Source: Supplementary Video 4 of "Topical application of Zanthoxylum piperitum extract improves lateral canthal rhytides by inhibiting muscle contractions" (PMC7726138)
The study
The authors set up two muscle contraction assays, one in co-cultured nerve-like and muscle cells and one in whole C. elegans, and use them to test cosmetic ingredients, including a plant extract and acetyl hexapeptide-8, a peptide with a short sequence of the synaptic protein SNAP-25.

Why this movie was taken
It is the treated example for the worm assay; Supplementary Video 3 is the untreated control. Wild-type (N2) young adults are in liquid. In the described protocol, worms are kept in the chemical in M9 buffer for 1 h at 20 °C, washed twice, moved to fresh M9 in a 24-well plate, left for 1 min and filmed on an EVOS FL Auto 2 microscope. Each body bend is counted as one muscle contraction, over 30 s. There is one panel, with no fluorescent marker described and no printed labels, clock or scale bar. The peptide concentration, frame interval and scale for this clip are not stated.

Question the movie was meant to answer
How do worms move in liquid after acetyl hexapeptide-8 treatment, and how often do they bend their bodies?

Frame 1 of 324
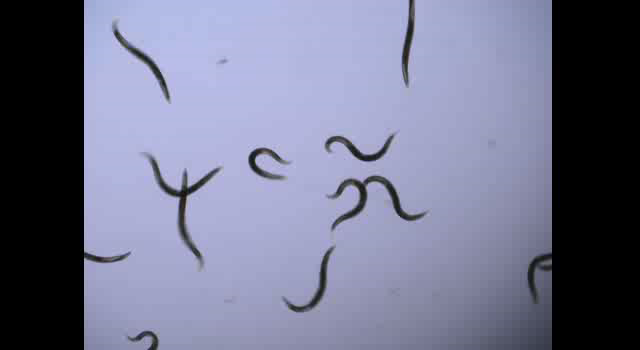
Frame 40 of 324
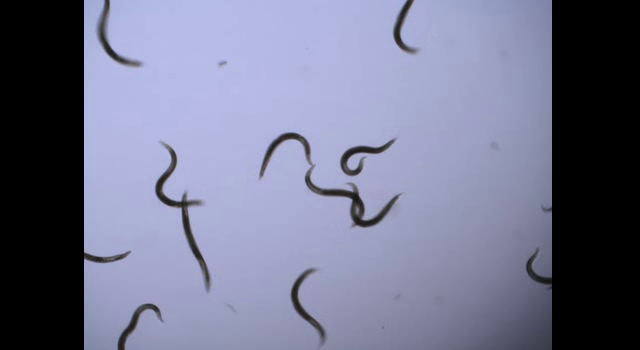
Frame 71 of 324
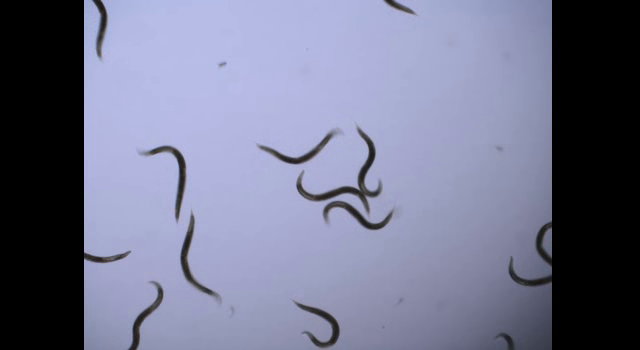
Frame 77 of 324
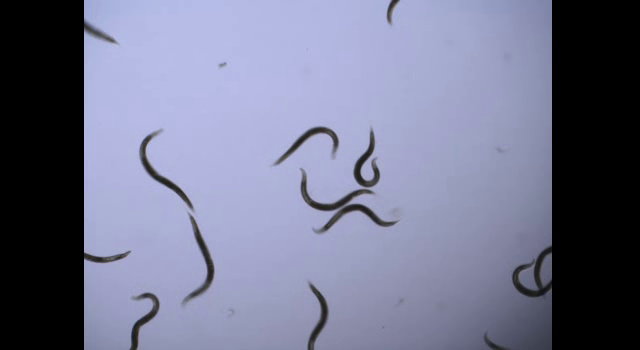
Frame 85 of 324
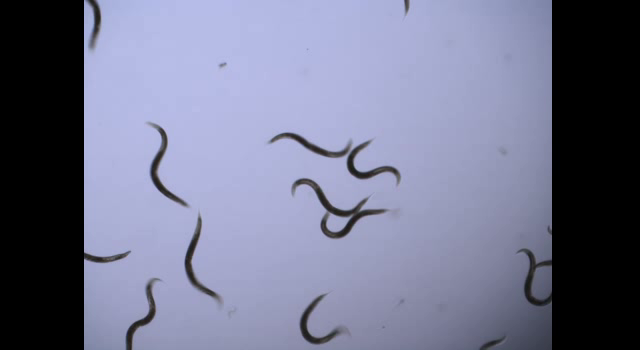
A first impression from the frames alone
Slower stroke together with deep, not weakened, body bending. Treated worms still form deep C, U and hook shapes throughout (e.g. frames 47, 77, 120, 191, 252, 314), while typical cycles are long in frames. The summary puts a typical treated worm near 24 frames per cycle and untreated swimmers at about 9-12, with greater summed bending in the treated worms. A simple fall in excitatory release would be expected to reduce bend depth as well as rate. Keeping or increasing depth while the cycle lengthens looks more like a changed rhythm or gait: slower pattern generation, altered proprioceptive or neuromodulatory state, or higher mechanical load. This is inference. The frame interval of either clip is unknown, and blur may flatten fast untreated worms.

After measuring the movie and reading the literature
Peptide-treated worms swim slower but bend deeper
In the one treated example clip, all nine measurable worms took more video frames per stroke than every swimming worm in the untreated clip, and seven of the nine folded their bodies more deeply than any of them, but the cause of this changed swimming style cannot be told from two clips.

What cannot be settled comes first. There is one treated clip and one untreated clip, no clock, no vehicle or scrambled-peptide control and no replicate. Cause and mechanism are therefore untested.

What is seen is clear. A swimming worm throws its body into alternating bends. Tracking isolated worms with one pipeline, I could measure nine probable treated worms and fifteen untreated swimming groups. All nine treated worms took longer per stroke than every untreated group (median 23 against 10 frames). Seven of nine swung through a larger body angle than every untreated group, and all nine exceeded the untreated median. Bend swings were larger at both ends and mid-body. The body wave was shorter, 1.4 against 2.15 body lengths, with six of nine below every untreated group, and sampling the treated worms as coarsely as the fast controls did not remove this. Imitating the control's blur did not remove the depth difference. Two nearly motionless, bent control tracks were set aside; with them included the medians hold but the complete separation does not.

Several measurements are weaker. Fitted curvature amplitude is marginal in well-fitted tracks (p = 0.055), and one treated worm is as shallow as the shallowest control. Mid-body sweep per half-cycle is not significantly larger, and bend speed per frame is about 40% lower.

So the first reader's observation is confirmed and the interpretation partly supported: form changed as well as rate. The further step, that excitatory release is spared or the rhythm generator altered, is not shown. I tested one such idea, that the rhythm reverses late so longer bends grow larger. The pooled correlation vanished between worms (p = 0.33) and within worms (p = 0.13), so I dropped it.

Slow, deep, short-wave bending resembles worms under higher load, but washing into fresh buffer is described. Loss of GABA release is a poor fit because it shrinks amplitude. A solvent or sedative effect is a serious rival: ethanol alone makes immersed worms slow and crawl-like, and worms needed 10% or more of the preparation while cells needed 100 ppm. The untreated field also holds eggs and larvae that the treated one lacks, so age or plate may differ.

The paper plots only contraction rate for worms. The nearest paper opened is the ethanol study; what remains new is a deeper, shorter-wave stroke in a clip labelled with this peptide. The deciding experiment is vehicle, scrambled peptide and peptide, blind, at one known frame rate, plotting frequency against curvature and wavelength for each worm.

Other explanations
1. Different frame intervals. For: no clock. Against: cannot change depth or wavelength; similar exposure fraction and brightness. Sole cause 0.03; contributes to the rate ratio 0.2.

2. Motion blur or coarse sampling of fast control worms. For: control is faster, 10 frames per cycle. Against: averaging up to 5 treated frames and taking every 2nd or 3rd frame change nothing of note. 0.03.

3. Simple fall in excitatory release (authors' BoNT-like view). For: lower rate, lower bend speed per frame, and fitted amplitude only marginally raised in well-fitted tracks (p = 0.055). Against: 7 of 9 worms fold deeper than all controls. Not excluded: slower driving could still reach deep bends. 0.25.

4. Preferential loss of GABA release. For: slow and shorter wave in GABA mutants. Against: their amplitude falls (PMC7986531). 0.05.

5. Higher load from carried-over viscous solution. For: viscosity gives lower frequency and higher curvature (PMC8560089) and shorter waves (PMC4277086), the closest kinematic match. Against: two washes and fresh M9 described; whether this clip was washed is not stated. 0.15.

6. Solvent, preservative, osmotic or sedative effect of a strong preparation. For: worms need 10% or more while cells need 100 ppm; 100 ppm alone does almost nothing in worms by the bars of Fig. 3A; no vehicle control described; ethanol gives slow crawl-like bends in liquid (PMC3969370). Against: composition not given; straight-frame length not clearly changed. 0.3.

7. Different age, plate or crowding. For: eggs and larvae only in the control; treated worms often touch. Against: isolated worms show it; body length similar. 0.25.

These overlap and do not sum to 1.

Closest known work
Nearest: PMC3969370 (opened). Wild-type worms in ethanol under liquid bend less often and show fewer C and more crawl-like S postures; azide slows them equally without that change. Same: a chemical in liquid slows and reshapes the stroke. Differs: agent; ethanol present during filming; bends often fail to propagate; depth not compared in the passages read, and the treated worms here still form deep C and U shapes. Left as new: deeper bends with a shorter wave in the clip labelled acetyl hexapeptide-8, an agent for which I found only rate data in worms.

PMC8560089 (opened): viscosity lowers frequency and raises curvature amplitude. Same direction; cause is load, not a chemical.
PMC4277086 (opened): more viscous media give shorter, slower waves; low-viscosity swimming has lower curvature than crawling. Same direction; cause is load.
PMC7986531 (opened): GABA loss slows swimming and shortens the wave, but amplitude falls, opposite to here.
PMC12520774 (opened): flp-15 mutants bend more deeply; genetic, not treated swimmers.
Searches for this peptide in worms or invertebrates found no worm gait study.

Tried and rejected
Late switching at constant bend speed: pooled correlation failed between worms (p = 0.33, n = 8) and within worms (p = 0.13); dropped. Blur: rejected. Coarse sampling as the source of the wavelength gap: rejected. Threshold choice: rejected. Duplicate frames: none; skipped-frame jumps 13/324 and 16/501. Frame interval from blur: inconclusive. Body shrinkage: straight-frame length not different (p = 0.27), though per-track midline length is shorter (91 vs 97 px, p = 0.01) and area is smaller (645 vs 780 px, p = 2e-5), both open to blur and posture effects. Mean bend offset is larger in treated tracks (16 vs 3 deg), but many tracks are short, so this is not claimed. Coiled, touching and edge worms were dropped in both clips, so the nine worms are the isolated ones only.

